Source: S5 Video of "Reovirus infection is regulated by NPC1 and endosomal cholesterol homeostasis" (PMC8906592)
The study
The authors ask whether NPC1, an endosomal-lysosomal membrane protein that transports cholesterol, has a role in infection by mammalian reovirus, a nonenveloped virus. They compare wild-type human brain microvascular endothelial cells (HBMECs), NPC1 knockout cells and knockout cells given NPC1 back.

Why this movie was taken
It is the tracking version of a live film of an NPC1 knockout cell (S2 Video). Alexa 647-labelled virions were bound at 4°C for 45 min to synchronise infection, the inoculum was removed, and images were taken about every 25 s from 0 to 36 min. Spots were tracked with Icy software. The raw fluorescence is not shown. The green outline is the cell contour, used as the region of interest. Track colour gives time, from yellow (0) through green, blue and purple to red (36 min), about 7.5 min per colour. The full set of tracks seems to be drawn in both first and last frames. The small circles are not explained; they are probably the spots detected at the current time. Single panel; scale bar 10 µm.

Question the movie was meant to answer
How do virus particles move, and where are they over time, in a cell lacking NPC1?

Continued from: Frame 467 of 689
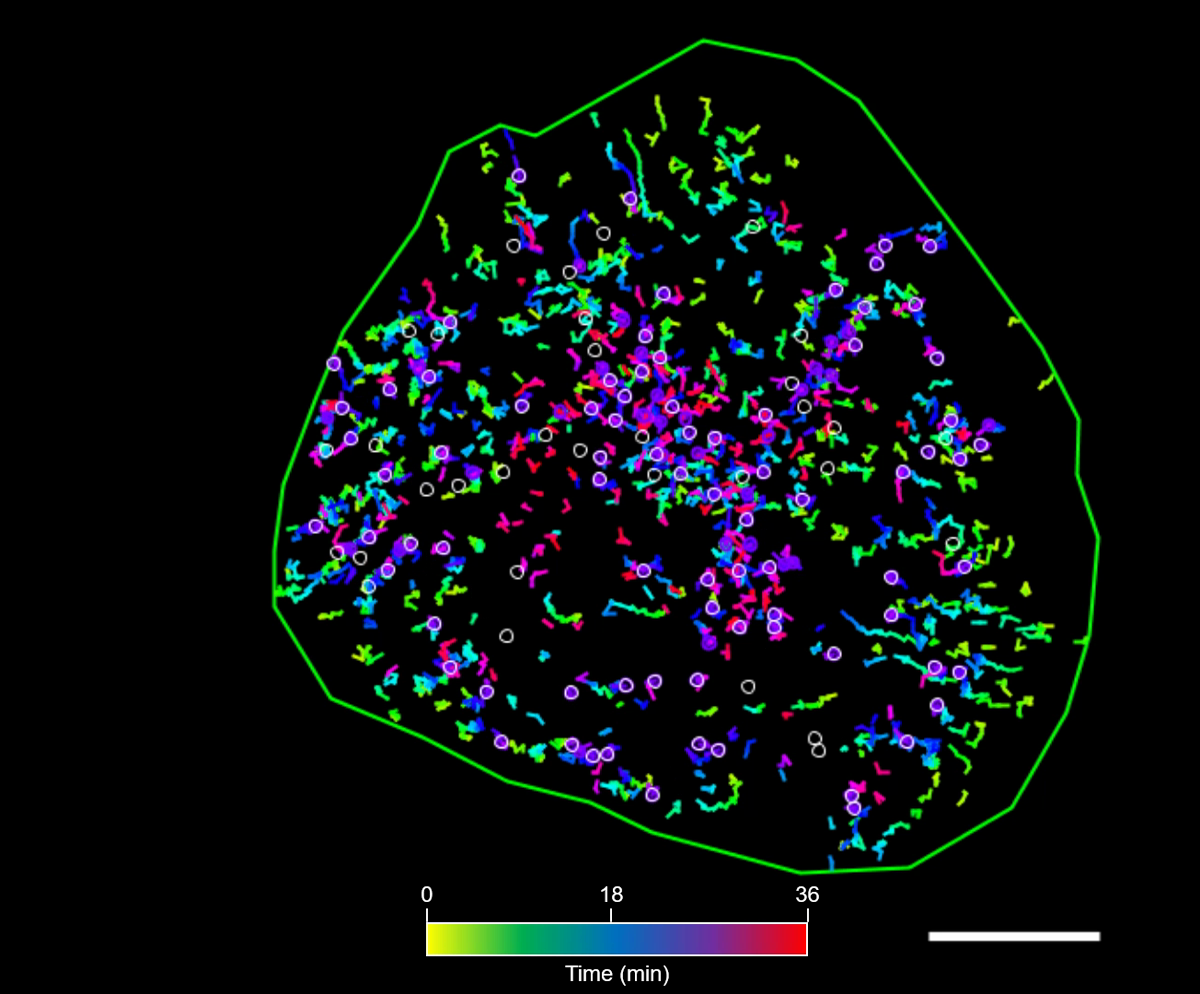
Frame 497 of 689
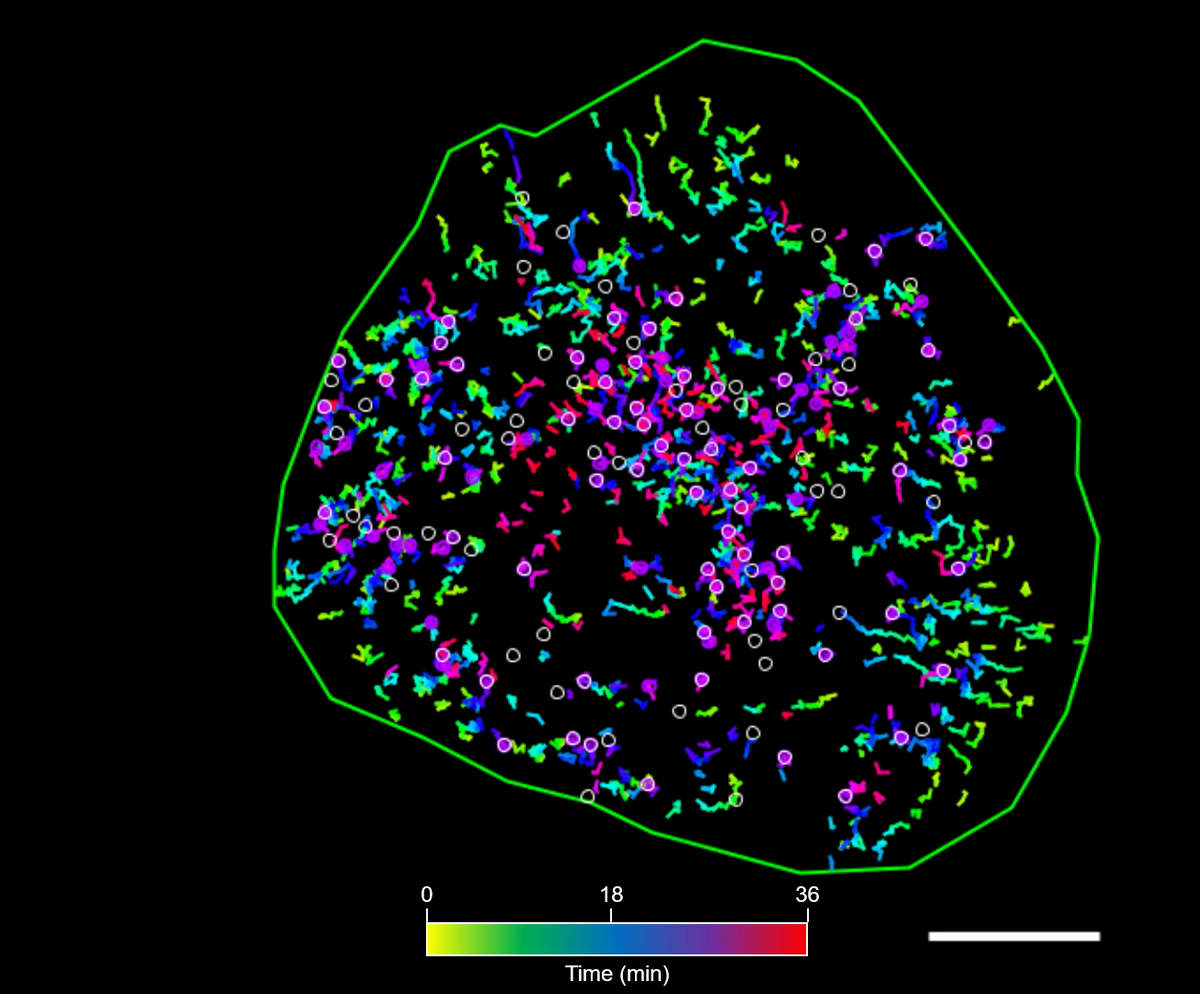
The cell's virus distribution is nearly at a standstill over this minute. Among peripheral virions, about as many move outward as inward, and on the lower-left side neighbours move in mixed directions, so there is no shared crawl. The raw fluorescence beside the nucleus stays near half of the cell's signal. The upper-left virion is the exception: it continues inward by about 1.3 µm in 1.2 min, close to 0.02 µm per second, although its detections become unlinked, while its neighbour slows further.

On the far side of the nucleus, an unlinked detection was there at the start; by about 19.3 min a linked virion occupies nearly the same place, where a short late track starts, and a few unlinked ones come and go below it. These spots are faint, several times weaker than those of the main cluster, so one linked virion is only a hint that virus compartments might spread around the nucleus.

Linked detections in the main cluster fluctuate without a lasting rise, and many left-side tracks miss detections in the last step, so loading cannot be separated from focus changes.

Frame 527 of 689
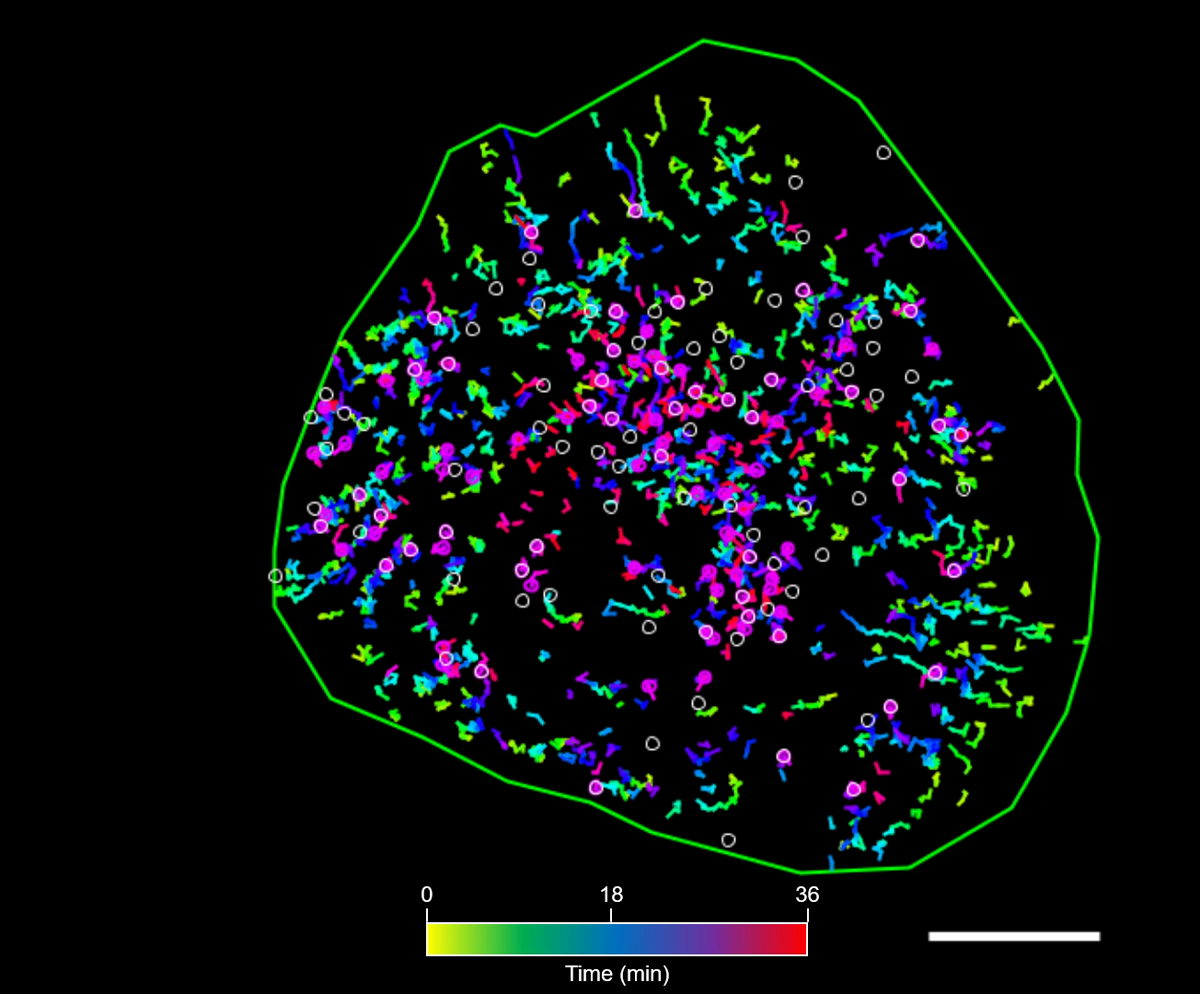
The cell is now losing virus from its margins as its body starts to draw together. Within the drawn outline, which stays fixed, the share of raw fluorescence in the outer cytoplasm falls from about 16% to 10% over roughly 3 min, and the granular cytoplasm becomes more compact. The lower margin loses several tracked virions without a matching gain just inside it, so detachment, focus loss or failed linking may add to this.

A small group of detections appears on the far side of the nucleus: one linked virion becomes two by about 21.7 min, with a few unlinked ones just below. They appear in place, no long path leads there, and they are faint in the raw film, so a focus shift as the cell changes shape is as likely as unlinked dynein runs or local clustering. The main cluster still dominates and its load looks steady, since bridged tracks offset missed detections.

The virion from the upper-left edge advances another 2 µm in 2.4 min, slightly slower than before, and is linked again. One at the lower right moves about 1.9 µm inward, if it is one particle, while the neighbour along the upper margin has stopped.

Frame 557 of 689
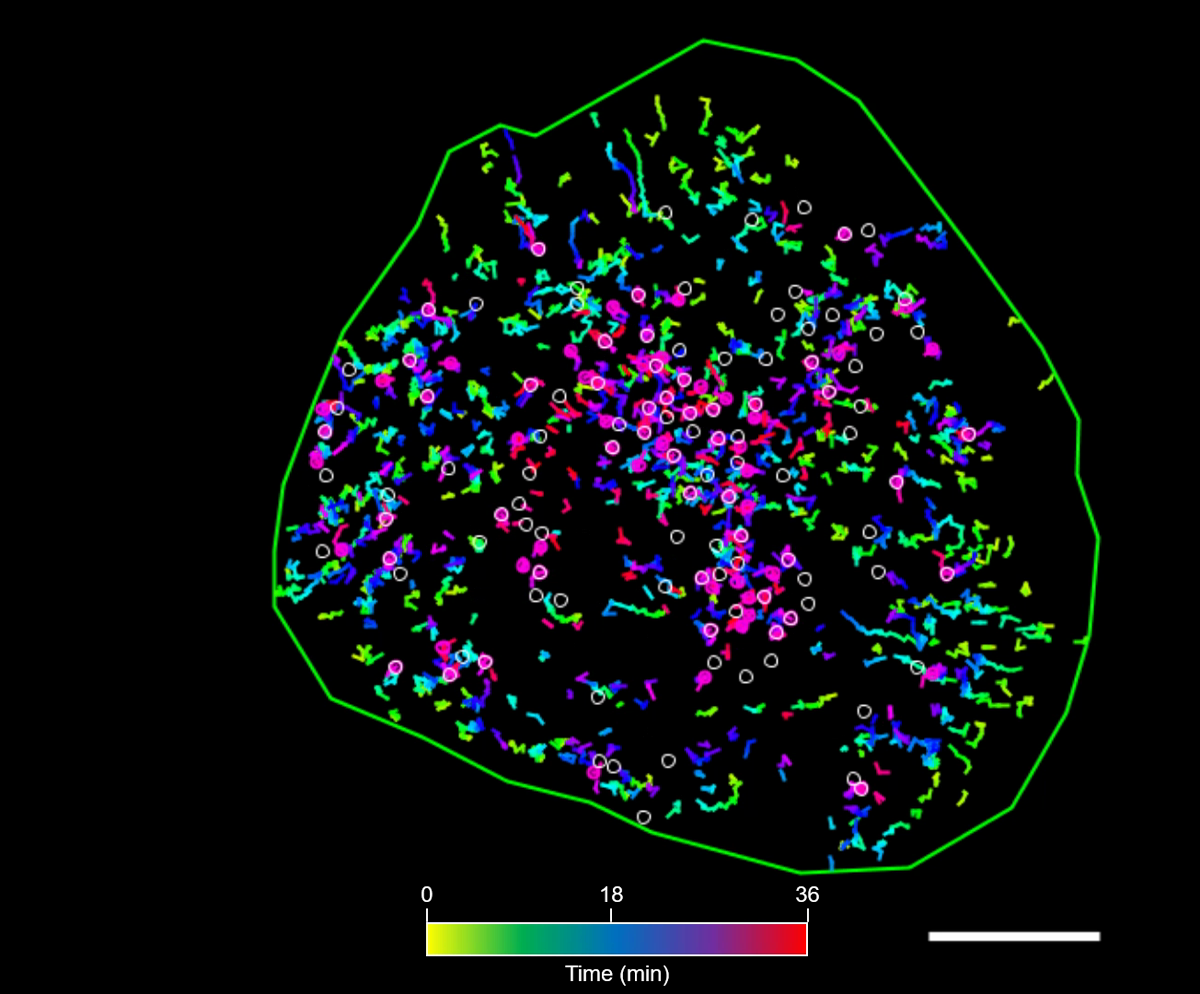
The cell keeps most of its virus in one cluster beside the nucleus while detections along the far side of the nucleus increase. The few linked virions there become about four, counting bridged tracks, and a linked virion appears higher up toward the main cluster, with unlinked ones around it. They build up without visible long inward paths and are about half as bright as those in the main cluster in the raw film. The nucleus is also visibly changing shape as the cell draws together, so faint virions carried into focus are as plausible as fast dynein-driven endosomes or local clustering. Their arc-like arrangement does follow the nuclear border seen in brightfield.

In the upper main cluster, more tracks regain detections, but bridged tracks make real loading modest; the limb beside the nucleus is steady. The left periphery loses a few tracked virions, mainly at the last step. That could mean delivery, but no paths connect the two areas, and detachment or lost detection would look the same.

The upper-left virion advances about 1 µm in 3 min, much slower than before, and the stopped neighbour's track ends. Perinuclear virus therefore persists near 25 min without NPC1, though its location says nothing about core escape.

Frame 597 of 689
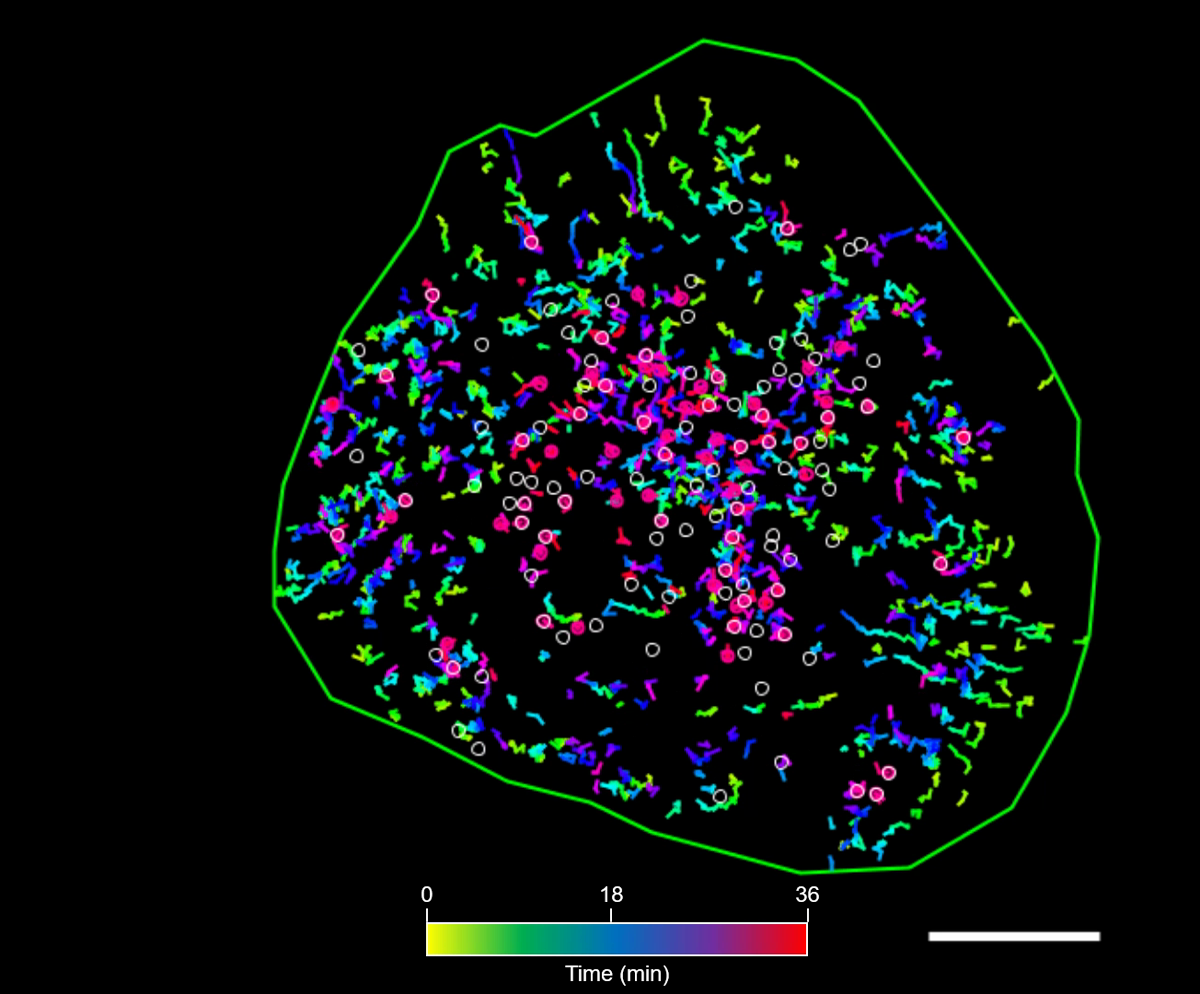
The cell continues to contract around its nucleus, and its peripheral virus thins while the juxtanuclear load persists. Tracked virions on the left periphery fall from about 13 detections to five in 4 min, and in the raw film a single bright mass lies in the granular cytoplasm on one side of the nucleus.

On the far side, linked virions, counting bridged tracks, hover between four and six and reach about eight only at the last time point, near 28.7 min, with several unlinked ones between them. A pair near the lower end of that border stays linked for part of the interval. No long inward paths lead there and the spots are faint, so clustering, focus changes and unlinked runs remain open, and a steady lengthening of the arc is not established.

The main cluster gains linked virions modestly on its right flank, while the limb beside the nucleus holds steady.

The upper-left virion stops and slips back about 0.5 µm, which fits an endosome with opposing motors or tethering better than continuous actin flow, although movement of the contracting cell could shift it too. Three linked virions still sit at the lower-right margin, so some virus remains peripheral even now.

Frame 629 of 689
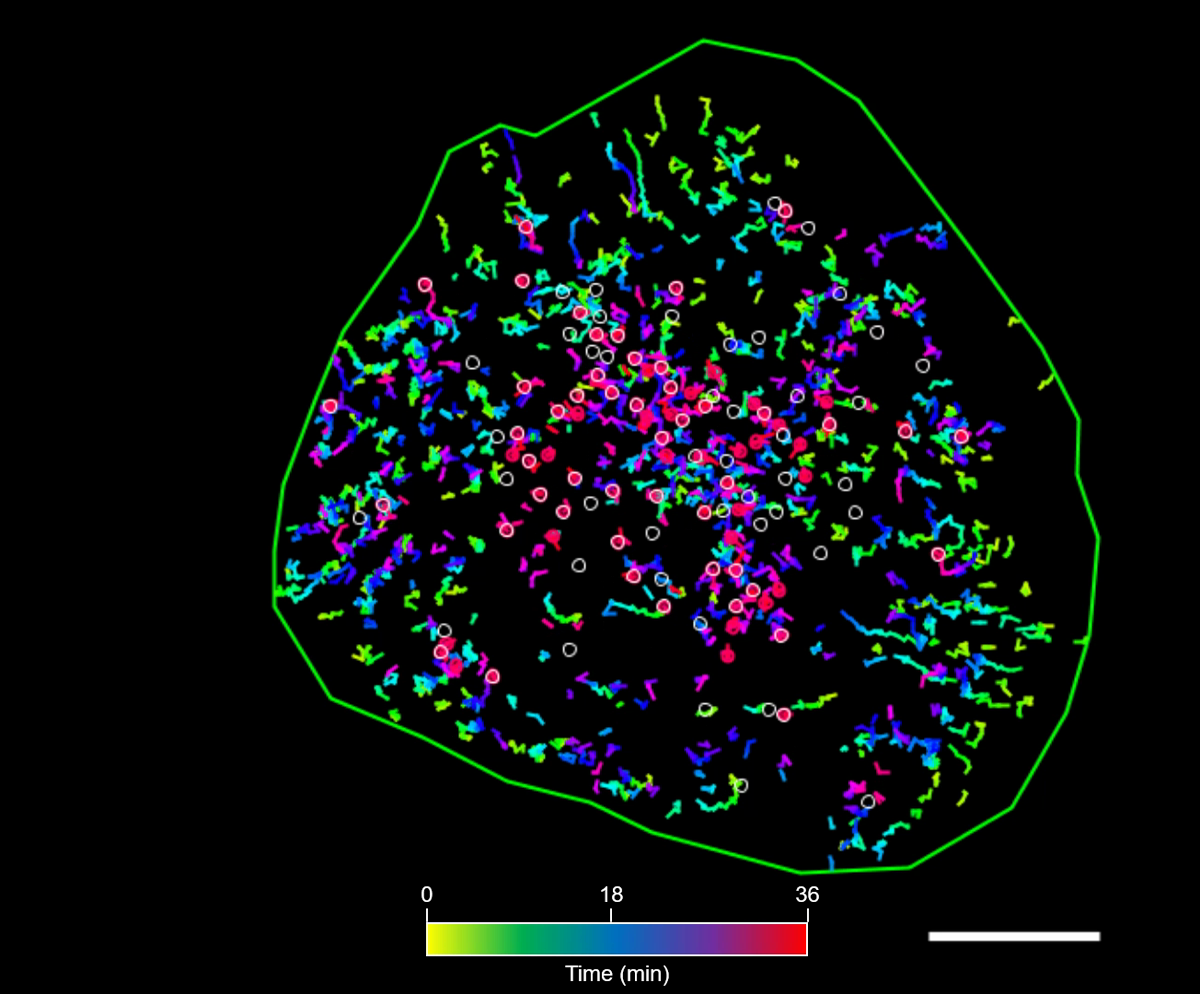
The cell's perinuclear virus stays roughly constant while its periphery goes on emptying. At the upper-left flank of the perinuclear cluster, linked virions increase to about five by 31.7 min, with several unlinked ones among them, but the gain comes mostly at the last time point and bridged tracks make its size uncertain. No long paths lead in, so delivery, endosome clustering and better detection remain open.

The far-side detections do not extend further: the lower pair loses linkage, while the rest stays roughly steady. Two linked virions persist within the sparse area, which brightfield shows to be the nucleus, so they lie above or below it, as expected while the cell becomes compact and thicker.

At the upper periphery, two virions move outward over 3 min: the upper-left one slips back another 0.9 µm, and one at the upper right retreats about 1 µm. A right-edge virion stays put, arguing against stage drift. Bidirectional endosome motors could explain this, as could cortical movement. Left and lower-margin tracked virions dwindle further, by delivery, contraction of the cell or lost detection.

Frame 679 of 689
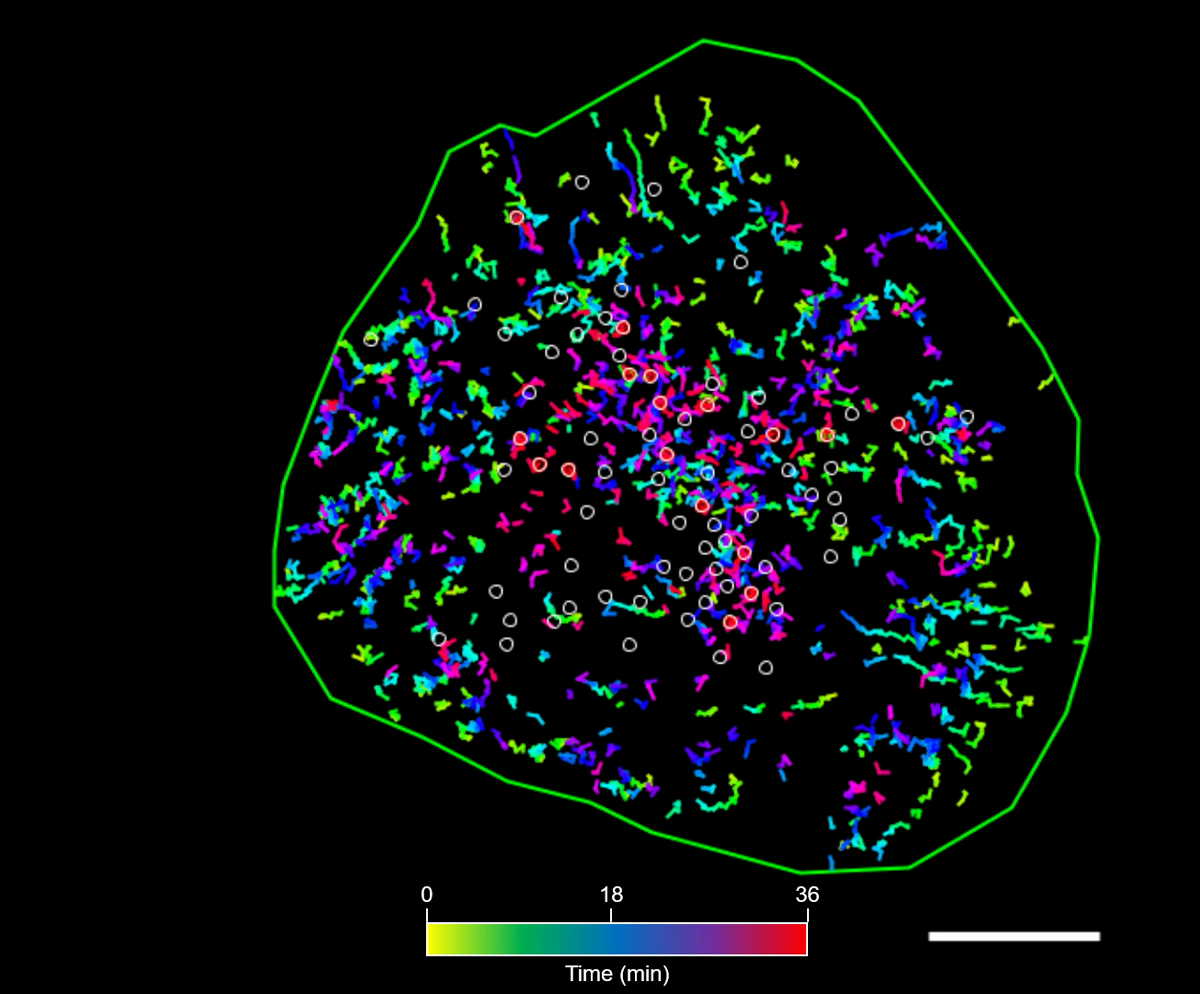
The cell ends the film with its detectable virus gathered beside its nucleus and almost none at the original margins, the reverse of the start. Brightfield of the same cell shows why the margins look so bare: the drawn outline is fixed, but by 36.7 min the cell itself has contracted into a compact body around the nucleus. Contraction and transport therefore both contribute to the inward shift. In the raw film over half of the virus-channel signal lies in and around one dense mass on one side of the nucleus, as endosomes collected near a microtubule-organising centre would produce.

Linked virions fall sharply in every region, mainly over the last few time points, while many unlinked ones remain in the same places. Linking needs later time points, so this is probably the film running out, helped by spots merging in the dense mass, rather than virions uncoating or cores escaping.

The upper-left virion goes undetected for four time points and is then linked about 0.8 µm further out. With that gap of 4 min or more, it may be a different particle, so its earlier reversal gains little support.

Without NPC1, inward redistribution therefore still occurs. If infection fails, a step after transport, such as uncoating or core escape, becomes a likelier defect, but testing that needs wild-type cells and core markers.

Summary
Reovirus binds receptors and enters by endocytosis; in other work, endosomes carry it inward, cathepsins strip its outer capsid and the core reaches the cytosol. Here an NPC1 knockout cell redistributes virions from its margins toward its nucleus. Times follow the clock of the source film, which runs at about 23 s per time point until 20 min and then about 1 min. At 0 min most detections lie in the outer cytoplasm. For about 4.5 min they mostly jitter, shifting about 1 µm or less. From then on, individual virions move inward at only 0.01–0.03 µm per second, starting at different times. This probably reflects retrograde actin flow, withdrawal of the margin or intermittent dynein pulling. Between about 4 and 7 min the raw film also shows bright clumps merging and travelling some 5 µm inward, which the tracks miss. Perinuclear virus builds from about 4–5 min, rises steeply from about 13 to 17 min and then levels off, beside an area that brightfield confirms as the nucleus. After about 19 min the cell itself contracts, its outer cytoplasm empties and faint detections appear on the far side of the nucleus. By 36.7 min most virus lies in one dense mass beside the nucleus. The late loss of linked tracks probably reflects the film ending. Uncoating and core escape are not visible.

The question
The movie answers it partly. Without NPC1, virions start mainly at the periphery (frame 1), move slowly and unevenly inward (frame 225), gather beside the nucleus (frames 365 and 437) and are mostly central at the end (frame 679). Movement is largely local jitter, with a minority of directed paths of several micrometres. NPC1 is therefore not strictly needed for inward redistribution in this cell. Few long tracks lead to the centre, partly because clumped and crowded virions are poorly linked. The drawn outline is fixed while the cell shrinks inside it, so contraction adds to the apparent delivery, and lost detections can mimic it. In the companion wild-type film the cell also contracts, but its virus spots stay more spread out: at the end half lie within about 9 µm of their centre, against about 4 µm here. One cell of each cannot establish a difference. The tracks also cannot show whether virions are internalised, uncoated or infectious.

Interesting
First, peripheral virions drift inward in nearly even steps at 0.01–0.03 µm per second. This could be receptor-bound virus riding actin flow before uptake; surface-bound papillomavirus moves at about 0.04 µm per second this way [PMC2518865]. It could also be a retracting margin. I am confident of the drift, much less of its cause. Labelling actin and membrane, inhibiting actin or microtubules separately, and using an acid-strip or antibody test for surface virus would distinguish these possibilities.

Second, virus-rich clumps at the upper right join and travel toward the nucleus by about 7 min at roughly 0.04 µm per second. They might be fusing endosomes or virions gathered on the surface. The movement is clear in the raw film, its cause is not. Imaging with Rab5, Rab7 and microtubules, with dynein inhibited, would test this.

Third, virus gathers on one side of the nucleus and ends as a single dense mass. Endosomes, perhaps cholesterol-laden, may collect around an off-centre microtubule-organising centre. Confidence is moderate for the position and low for the cause without organelle markers. Labelling centrosome, late endosomes and cholesterol, and imaging every second in three dimensions, would test it and reveal missed fast arrivals.

